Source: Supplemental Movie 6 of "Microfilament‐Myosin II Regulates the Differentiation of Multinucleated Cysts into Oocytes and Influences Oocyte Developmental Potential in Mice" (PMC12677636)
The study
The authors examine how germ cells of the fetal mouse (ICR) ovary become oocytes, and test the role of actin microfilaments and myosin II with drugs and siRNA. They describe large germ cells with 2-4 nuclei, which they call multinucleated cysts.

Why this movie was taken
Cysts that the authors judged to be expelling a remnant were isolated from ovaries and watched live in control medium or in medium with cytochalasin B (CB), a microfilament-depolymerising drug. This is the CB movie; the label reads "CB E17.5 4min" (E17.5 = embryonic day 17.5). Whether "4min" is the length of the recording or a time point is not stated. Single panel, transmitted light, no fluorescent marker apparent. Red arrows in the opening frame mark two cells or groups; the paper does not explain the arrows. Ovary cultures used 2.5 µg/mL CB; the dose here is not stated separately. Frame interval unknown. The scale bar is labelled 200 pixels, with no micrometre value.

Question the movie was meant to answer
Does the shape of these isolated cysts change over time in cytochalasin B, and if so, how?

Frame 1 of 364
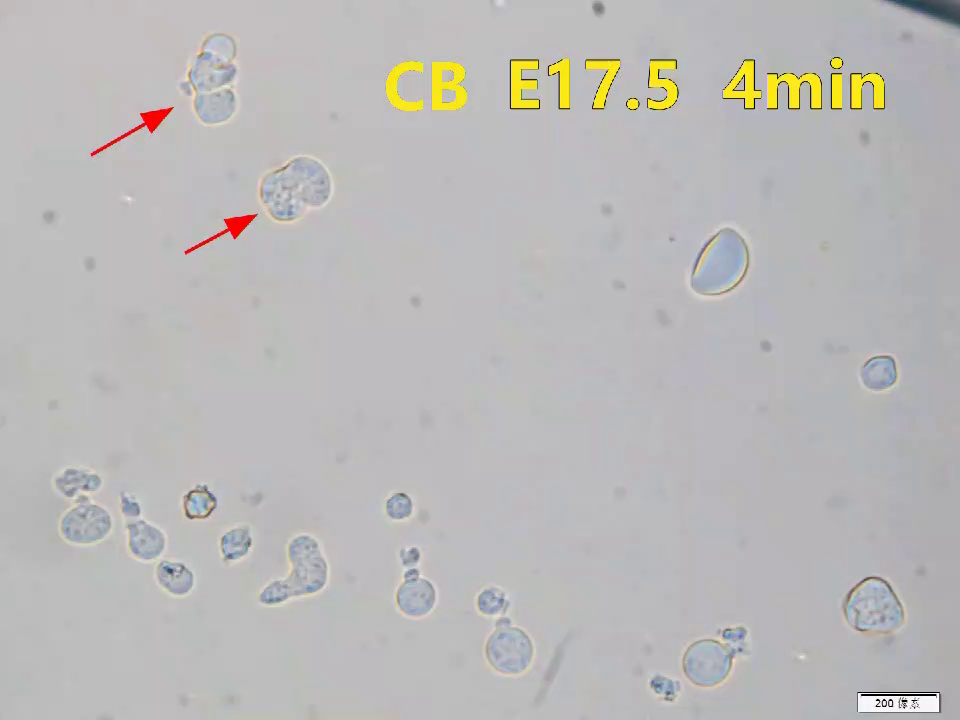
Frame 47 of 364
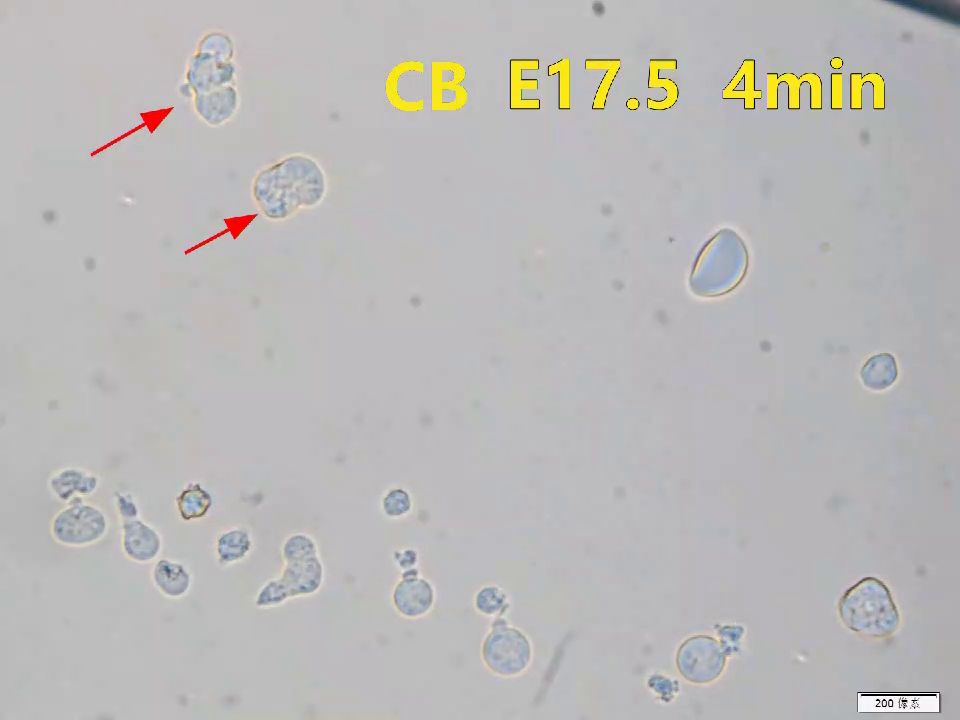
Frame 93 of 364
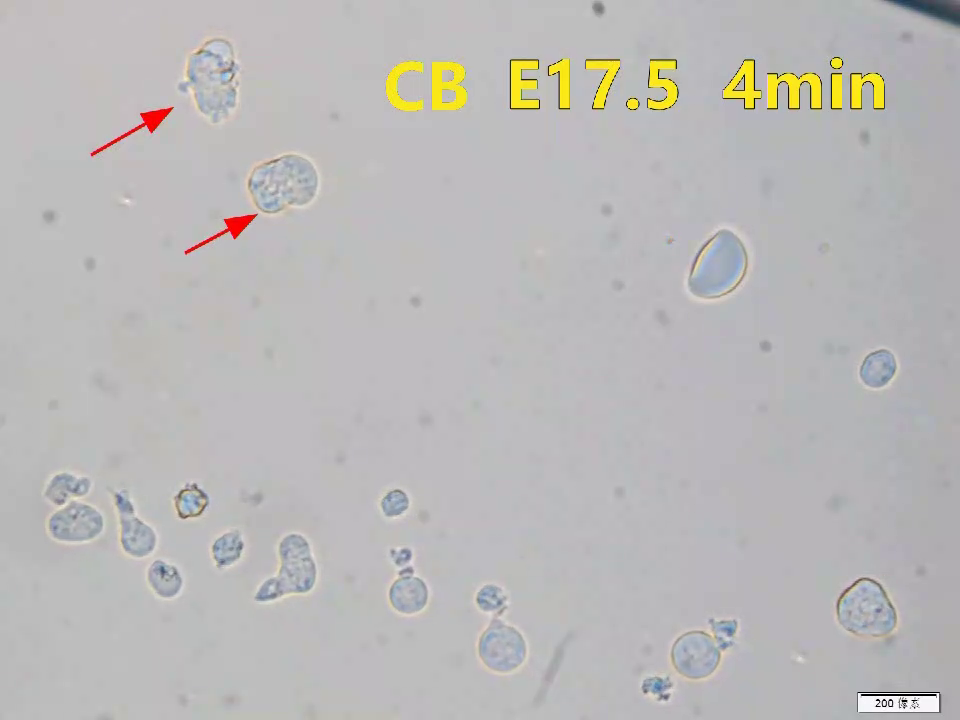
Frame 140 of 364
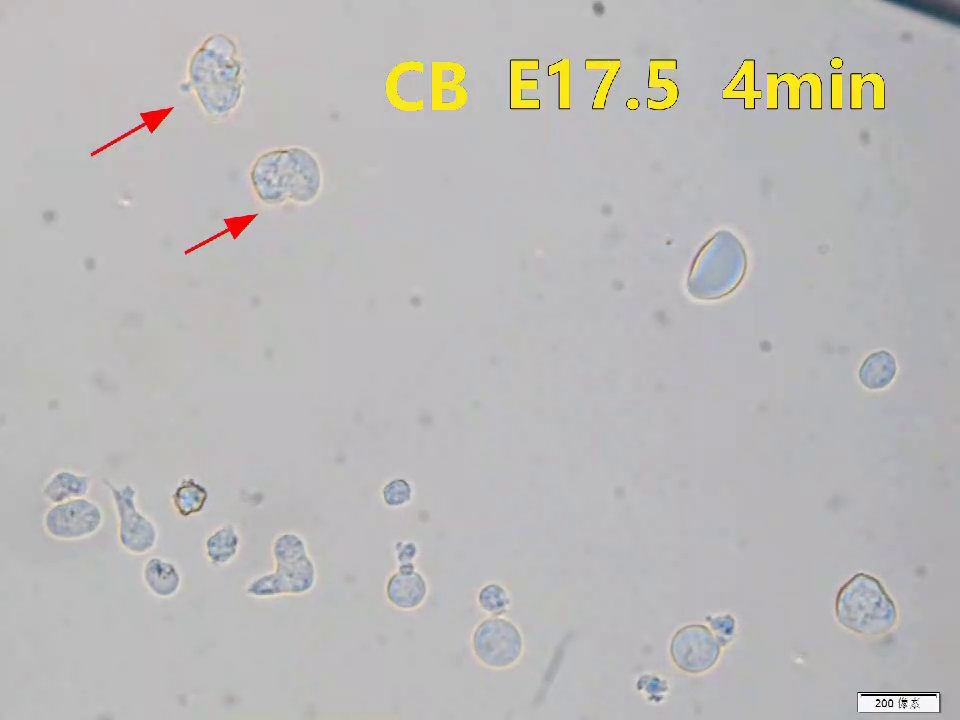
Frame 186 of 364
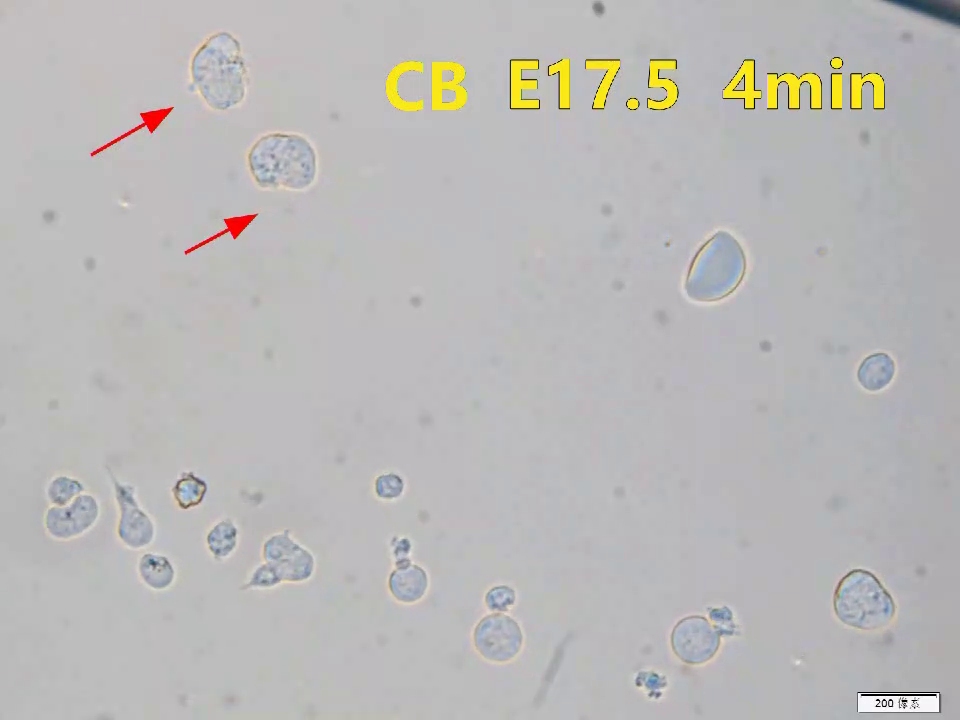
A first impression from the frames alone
A granular cluster may separate from its round cell in cytochalasin B, against the notes' 'no piece detaches'. Seen: at frame 1 the lower-left cluster lies against or almost against the round cell. By about frame 114 there is clear medium between them, and by frames 343-362 the gap is wider still, with centre spacing up by roughly a third or more by eye. The opposite cluster stays in contact throughout. Inference: if the two were joined at frame 1, this is the only candidate release in the movie, and losing filaments would not stop every separation. A weakened link could also be pulled apart by flow. The simpler reading is that the cluster is loose or stuck debris that drags on the dish while the cell drifts away. The contact sheets cannot show whether a thread ever joined them.

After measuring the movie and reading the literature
Loose clump beside cell was never visibly joined
One granular clump that seems to break away from a round mouse germ cell in an actin-dissolving drug already has a visible gap between it and the cell in the first frame, and the gap widens as the two drift differently.

The reader asked whether a granular clump beside one large round cell comes free in cytochalasin B. That would matter only if the two were joined at the start. I find no sign that they were, with one limit stated first: a very fine thread cannot be excluded.

Testing the test showed this. My first bridge measure missed synthetic threads of 5-15 grey levels, so it speaks only against a thick neck. A ridge measure clearly finds injected threads from about 10-15 levels and reads -23 to -48 on the joined cluster opposite. Towards the clump it reads -2.1 to -4.3 in 8 of 8 frames, the same within noise as other directions round the cell. A real thin process on another cell dips mostly 4-6 levels, so an equally faint link could escape it. By eye, no thread is seen.

The gap itself is clear in frame 1, about 10 px, and it does widen: centre spacing rises from 48.7 to 67.7 px, or 39%. It first narrows to about 8 px by frames 45-75, then grows smoothly from about frame 80, with no jump.

Motion gives independent evidence. By frame 81, while spacing is still roughly constant, the clump had already moved 8.7 px relative to the cell. The joined cluster had moved 2.6 px, and four unconnected mobile objects 6.2-11.0 px. By frame 361 the values are 26.9, 9.4 and 12.9-29.8 px. So the clump moves like an unconnected object. Against this reading: there is one joined control; separation grew more (22.8 px) than for the four unconnected objects against this cell (1.1-12.6 px), which lie in other directions and farther away; and a bright line between bodies is not proof of separation, since other clusters with one stay beside their cells.

No attached cluster was seen to come free in 2 of 2 other movies, by eye on sampled frames.

The source text cites this movie for retraction of the expelled portion. Figures 1-4, 6 and 9 do not show this clump. Cells were made by trypsin and pipetting, so the clump may be a remnant shed earlier or debris; without a marker that is untested, as is the cause of the drift.

Conclusion, for this one pair: the widening is real, but release from an attached state is not supported. Two objects already apart drift further apart, which says nothing about whether filaments are needed for release.

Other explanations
1) A fine or slack thread, below detection, joined them at frame 1 and stretched or gave way at about frames 75-114. For: spacing is nearly constant to frame 75, then grows; the bright gap does not exclude a link; a process as faint as one seen on another cell could escape the ridge measure. Against: no thread by eye; no step in distance; and the clump already moves relative to the cell in frames 1-81 like unconnected objects. About 8%. 2) The clump is a remnant shed by this cell before filming, for example during trypsin digestion and pipetting, which Methods describe. Fits the main explanation; untestable without a marker, and not a release seen in CB. 3) Focus, compression or splice artefact creates the widening: not supported, objects keep shape and the trend is smooth. About 2%. Remaining about 2%: other causes, such as contact forces between cell and clump.

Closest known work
PMC12677636 (source; passages and Figs 1-4, 6, 9 opened): same cells and drug; reports remnants beside cysts and retraction in CB, not a release. PMC13226715 (opened, passages only): nearest other paper opened; live imaging of mouse fetal germ cells, blebbing, degeneration, and effect of cytochalasin D on blebbing, with no clump release in the passages read. PMC6485759 (search abstract only): myosin-dependent separation of residual bodies in C. elegans spermatids. PMC5031758 (search abstract only): cytochalasin D on earthworm germ-line cysts. Left as new: nothing that the evidence supports.

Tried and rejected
Threshold segmentation failed; replaced by circle fitting. A per-5-frame tracker stuck at zero for several objects and is not used; a check and 23 tracks are. The darkest-pixel bridge measure failed its synthetic-thread check and is kept only as evidence against a thick neck; the ridge measure of a check replaces it. The cellC bead strip was misplaced and the cellB strip reaches only -2 at one shell; neither is used as a control. The argument that a bright gap by itself proves separation was dropped after checks.

